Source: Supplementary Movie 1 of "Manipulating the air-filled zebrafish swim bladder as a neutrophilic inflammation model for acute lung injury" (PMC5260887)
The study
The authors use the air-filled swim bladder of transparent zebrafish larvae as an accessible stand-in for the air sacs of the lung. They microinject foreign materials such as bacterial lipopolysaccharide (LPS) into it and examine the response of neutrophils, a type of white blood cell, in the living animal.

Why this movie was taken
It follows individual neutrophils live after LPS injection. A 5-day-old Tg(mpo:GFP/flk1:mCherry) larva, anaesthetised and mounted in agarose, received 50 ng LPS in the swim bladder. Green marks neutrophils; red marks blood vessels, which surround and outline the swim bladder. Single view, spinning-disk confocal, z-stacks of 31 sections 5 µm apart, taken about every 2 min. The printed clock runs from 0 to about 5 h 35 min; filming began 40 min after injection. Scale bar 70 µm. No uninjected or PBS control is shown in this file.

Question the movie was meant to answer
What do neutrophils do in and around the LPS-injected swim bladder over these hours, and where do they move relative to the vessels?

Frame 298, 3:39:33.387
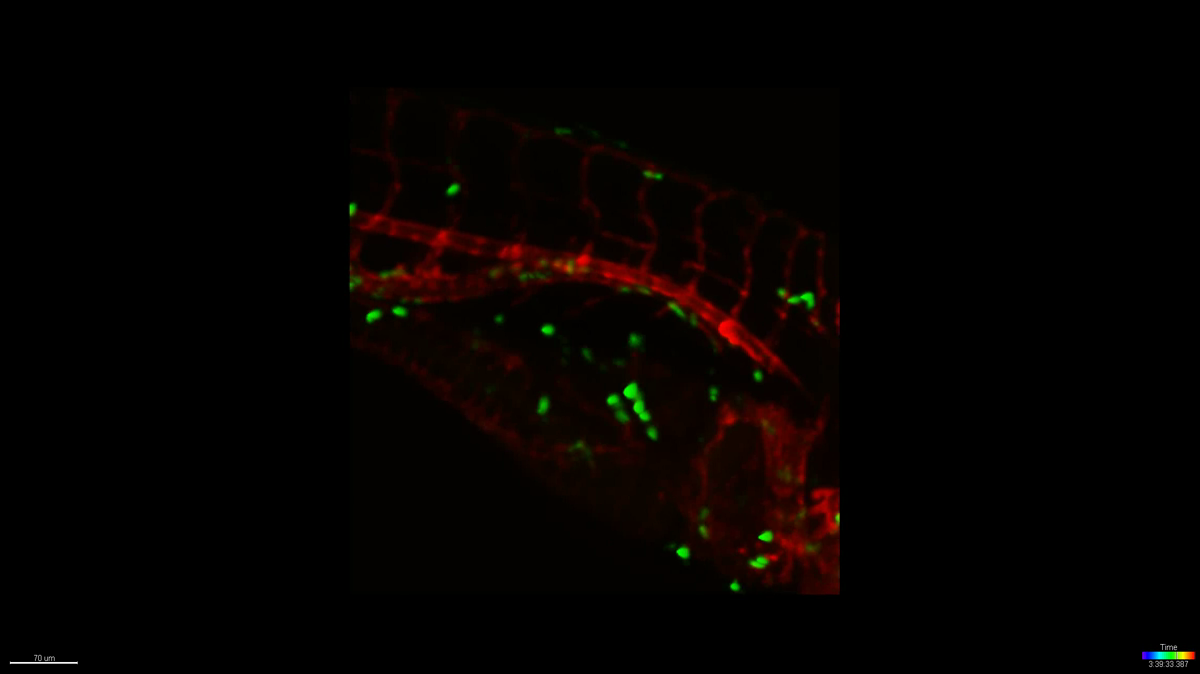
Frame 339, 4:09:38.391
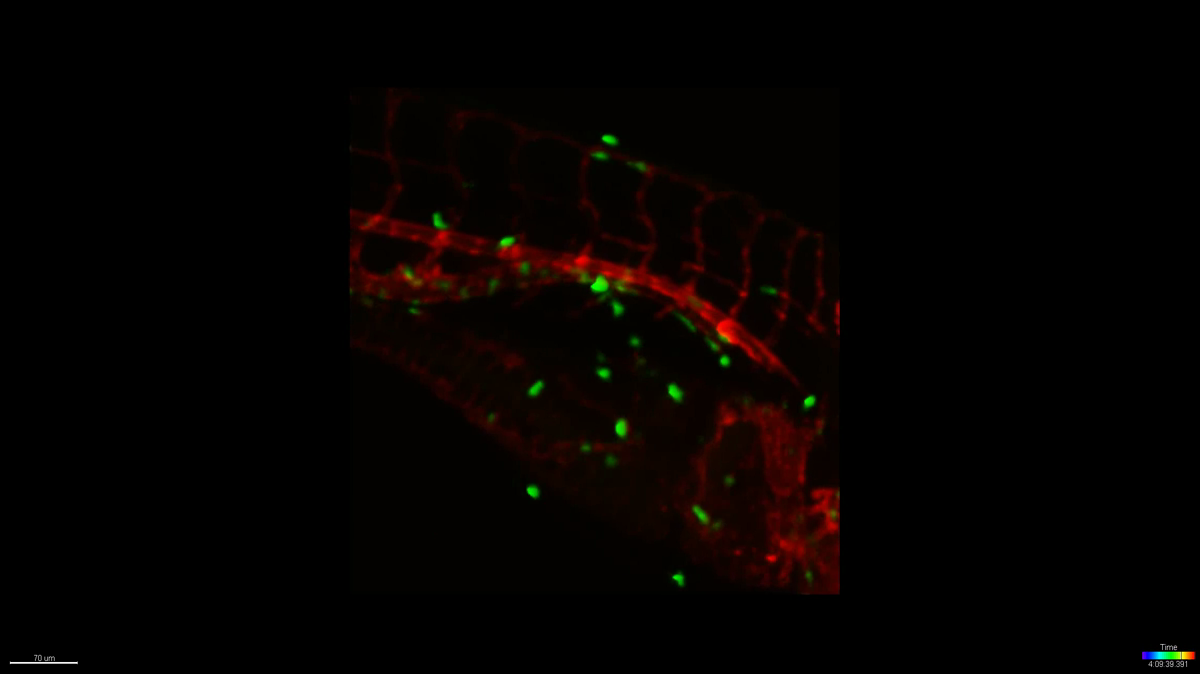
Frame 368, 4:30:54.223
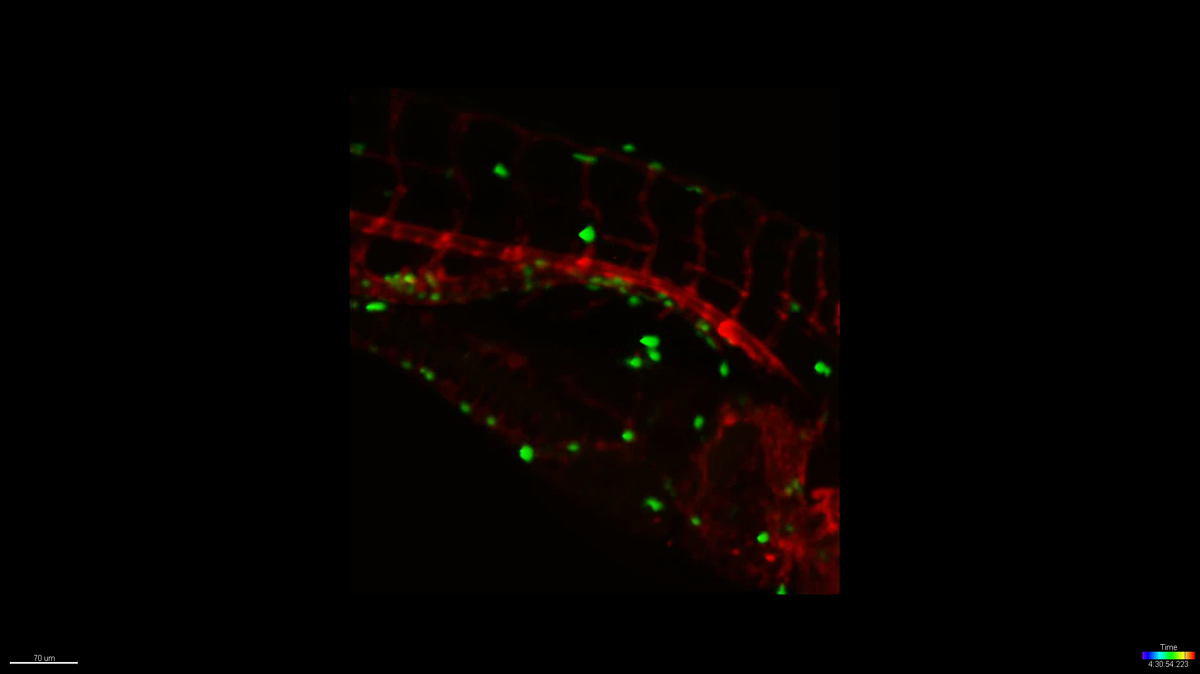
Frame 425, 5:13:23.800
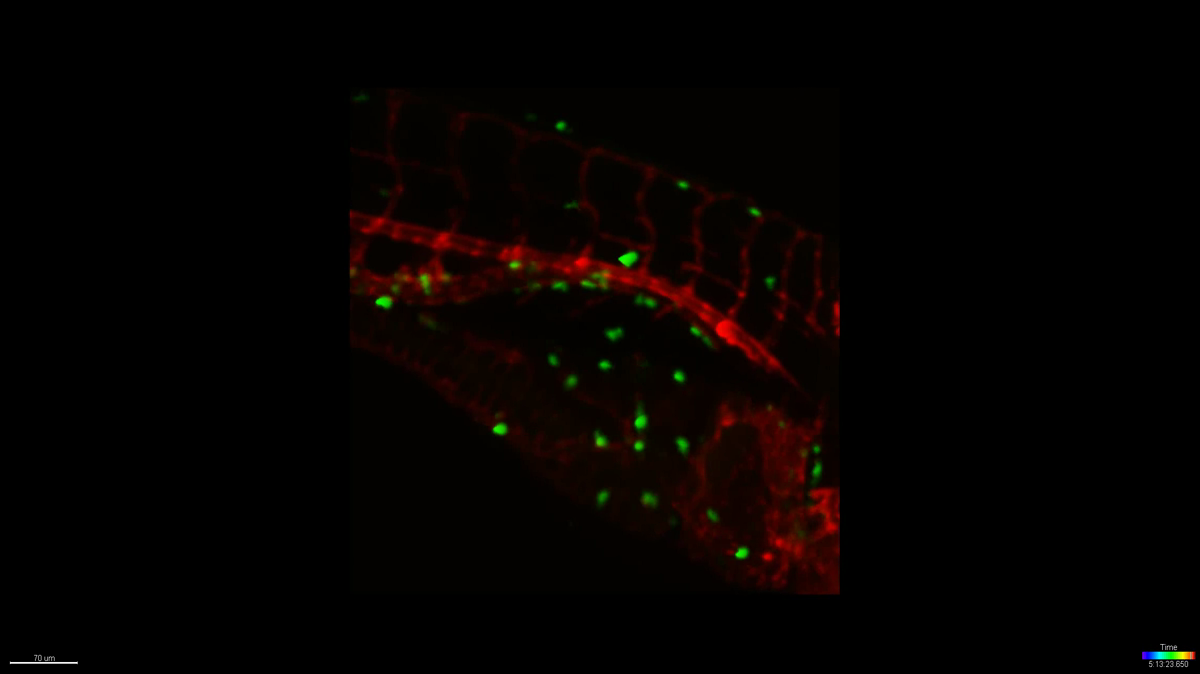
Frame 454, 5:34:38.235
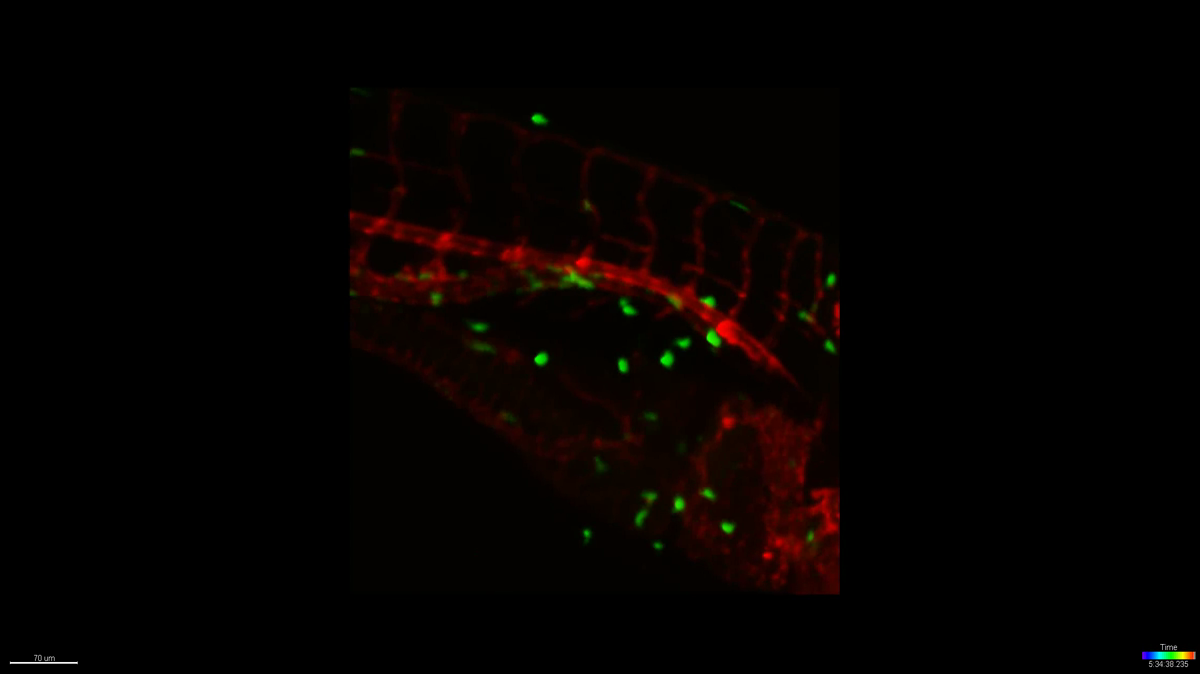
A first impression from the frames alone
A second, dim population of GFP-positive cells fills the ventral trunk vessel late, as bright neutrophils thin out over the bladder. Seen: the ventral trunk vessel carries few dim cells until about 3:13, then about a dozen or more small, often stretched dim cells per frame from about 3:40 to the end. Most change position between time points, while separate bright neutrophils cross the same vessel. Known: systemic inflammation can mobilise neutrophils from blood-forming tissue, and the kidney lies beside these vessels. Inference: this could be neutrophil mobilisation into blood, margination on the vein wall, newly GFP-positive immature cells in kidney, or slowing blood flow under long anaesthesia that lets stacks catch cells formerly too fast to record. The last would be physiological but not an LPS response.

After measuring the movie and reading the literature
White blood cells gather late along trunk vein
In one LPS-injected fish larva, about four hours after injection, the strip along the main trunk vein went from about four to about nineteen visible white blood cells per time point, some of them moving slowly, but one fish without a control cannot show whether LPS or failing blood flow under anaesthesia was the cause.

What cannot be tested comes first: this is one larva, with no PBS or uninjected fish filmed equally long and no record of heart rate or flow. The cause is therefore open.

The event itself is real. After repeated frames are removed, the movie has 190 time points. The strip along the vessel beneath the aorta, at the bladder roof, shows 4.3 green spots per time point before 3 h and 18.8 after 3.7 h; 63 of 64 late time points exceed every earlier one, with the step at 3.57 h, about 4.2 h after injection. The rise survives changes of threshold, and steady red, background and position exclude focus or gain.

The cells are dimmer on average, but brightness runs continuously into that of ordinary neutrophils, so a separate population is not shown. Some move slowly and stay: 22-42% of 1286 late spots lie in persistent tracks beyond what shuffled time gives, depending on the linking distance. The rest are unresolved. Slow tracks also exceed chance in the ventral gut vessel, though fewer, so the vein is not cleanly different. Lumen, wall and kidney cannot be told apart in a projection.

Two causes stand about level. Inflammation can bring neutrophils into blood and hold them on vein walls; recruitment from circulation 3-4 h after wounding is known in larvae. But the fish lay in 0.03% tricaine for about six hours, and long exposure to a lower dose slows embryonic blood flow. Green spots in the gut vessel rise at 3.78 h, in rows that vanish by the next time point. This fits more neutrophils in blood or slower flow, and flow had not stopped. Trunk tissue and right-hand vessels show no rise, which speaks against a general effect.

Bladder cells fall from 17.6 to 8.1 per time point, but their changes do not follow those in the vein (r = -0.06) and the gap between them stays quiet, so a direct move is not supported.

Movies 2 and 3 show single times and cannot test this. The paper's text and Figures 1-4 do not report it; Figure 2 ends at 28 min, and control fish in Figure 1c also have bright clusters behind the bladder. Supplementary Figures S1-S2 could not be seen. The nearest paper opened, PMC5470028, counts neutrophils in this vein after wounding. New here is only a late rise after bladder LPS, in one fish. Equally long-mounted PBS and uninjected larvae with heart rate would decide.

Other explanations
1. Circulation slows during about six hours in 0.03% tricaine (about 40%, as cause of holding or by making passing cells visible). Test needed, flow or heart rate, cannot be run. For: spots in the ventral gut vessel also rise (step at 3.78 h, 0.9 to 2.7 per time point), sometimes as rows of 7-12 spots with uneven 12-77 px gaps; 200 ug/ml tricaine over two days severely cut embryonic blood speed, and this study used 300 ug/ml for hours. Against: rows vanish by the next time point, so flow had not stopped; trunk and right-hand vessels show no rise; 22-42% of vein spots are in slow tracks.
2. Release from blood-forming tissue into blood (about 20%). For: gut-vessel rise. Against: total spots in the field stay at about 44-58; no source is seen.
3. Return of bladder cells to the vein (about 10%). For: opposite trends, bladder step shortly before the vein step. Against: changes uncorrelated (r = -0.06), decline of bright cells began at 1.3 h, and the gap holds only 0.5-1.5 spots per time point with no increase at onset.
4. Newly green kidney cells (about 10%). For: kidney adjoins the vein. Against: step within about 30 min, and image correlation is lost within about 5 time points.
5. Focus, gain, drift or repeated frames (under 3%): excluded by checks.

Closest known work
Nearest: PMC5470028 (passages opened) counts neutrophils in the posterior cardinal vein after tail damage and links entry into blood to Cxcl8b/Cxcr2. Same vessel and cell; wounding, not bladder LPS. PMC8453019 (passages opened) states that extra neutrophils come from circulation 3-4 h after wounding; similar delay. What is left as new: only the late, step-like rise along the trunk vein after a bladder LPS injection, in one larva.
PMC3401556 (passages opened): wound neutrophils shuttle to vessels and some re-enter. PMC4526548 (passages opened): tricaine lowers blood speed. PMC8882176 (passages opened): LPS in yolk, local peak at 5 h, no vein counts in the passages read. PMC4967926 (passages opened): head kidney adjoins the cardinal vein. PMC10427629 (passages opened): nothing closer found. PMC5105072 and PMC6020294 (search entries only, not opened): emergency production of myeloid cells after infection.

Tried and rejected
Repeated frames: removed. Focus, gain, drift: rejected. Threshold dependence: rejected. Stationary kidney fluorescence: rejected, correlation falls from 0.30 at lag 1 to about 0 by lag 5. My earlier claim that most vein cells are held: withdrawn; only 22-42% of spots are shown in persistent tracks above shuffled time. Clean contrast with the gut vessel: narrowed, 12-px tracks there also exceed chance. Redistribution from bladder to vein: not supported, r = -0.06 and no gap traffic. Even bead spacing as proof of one cell imaged at successive planes: gaps too uneven. Complete arrest of circulation: not supported.

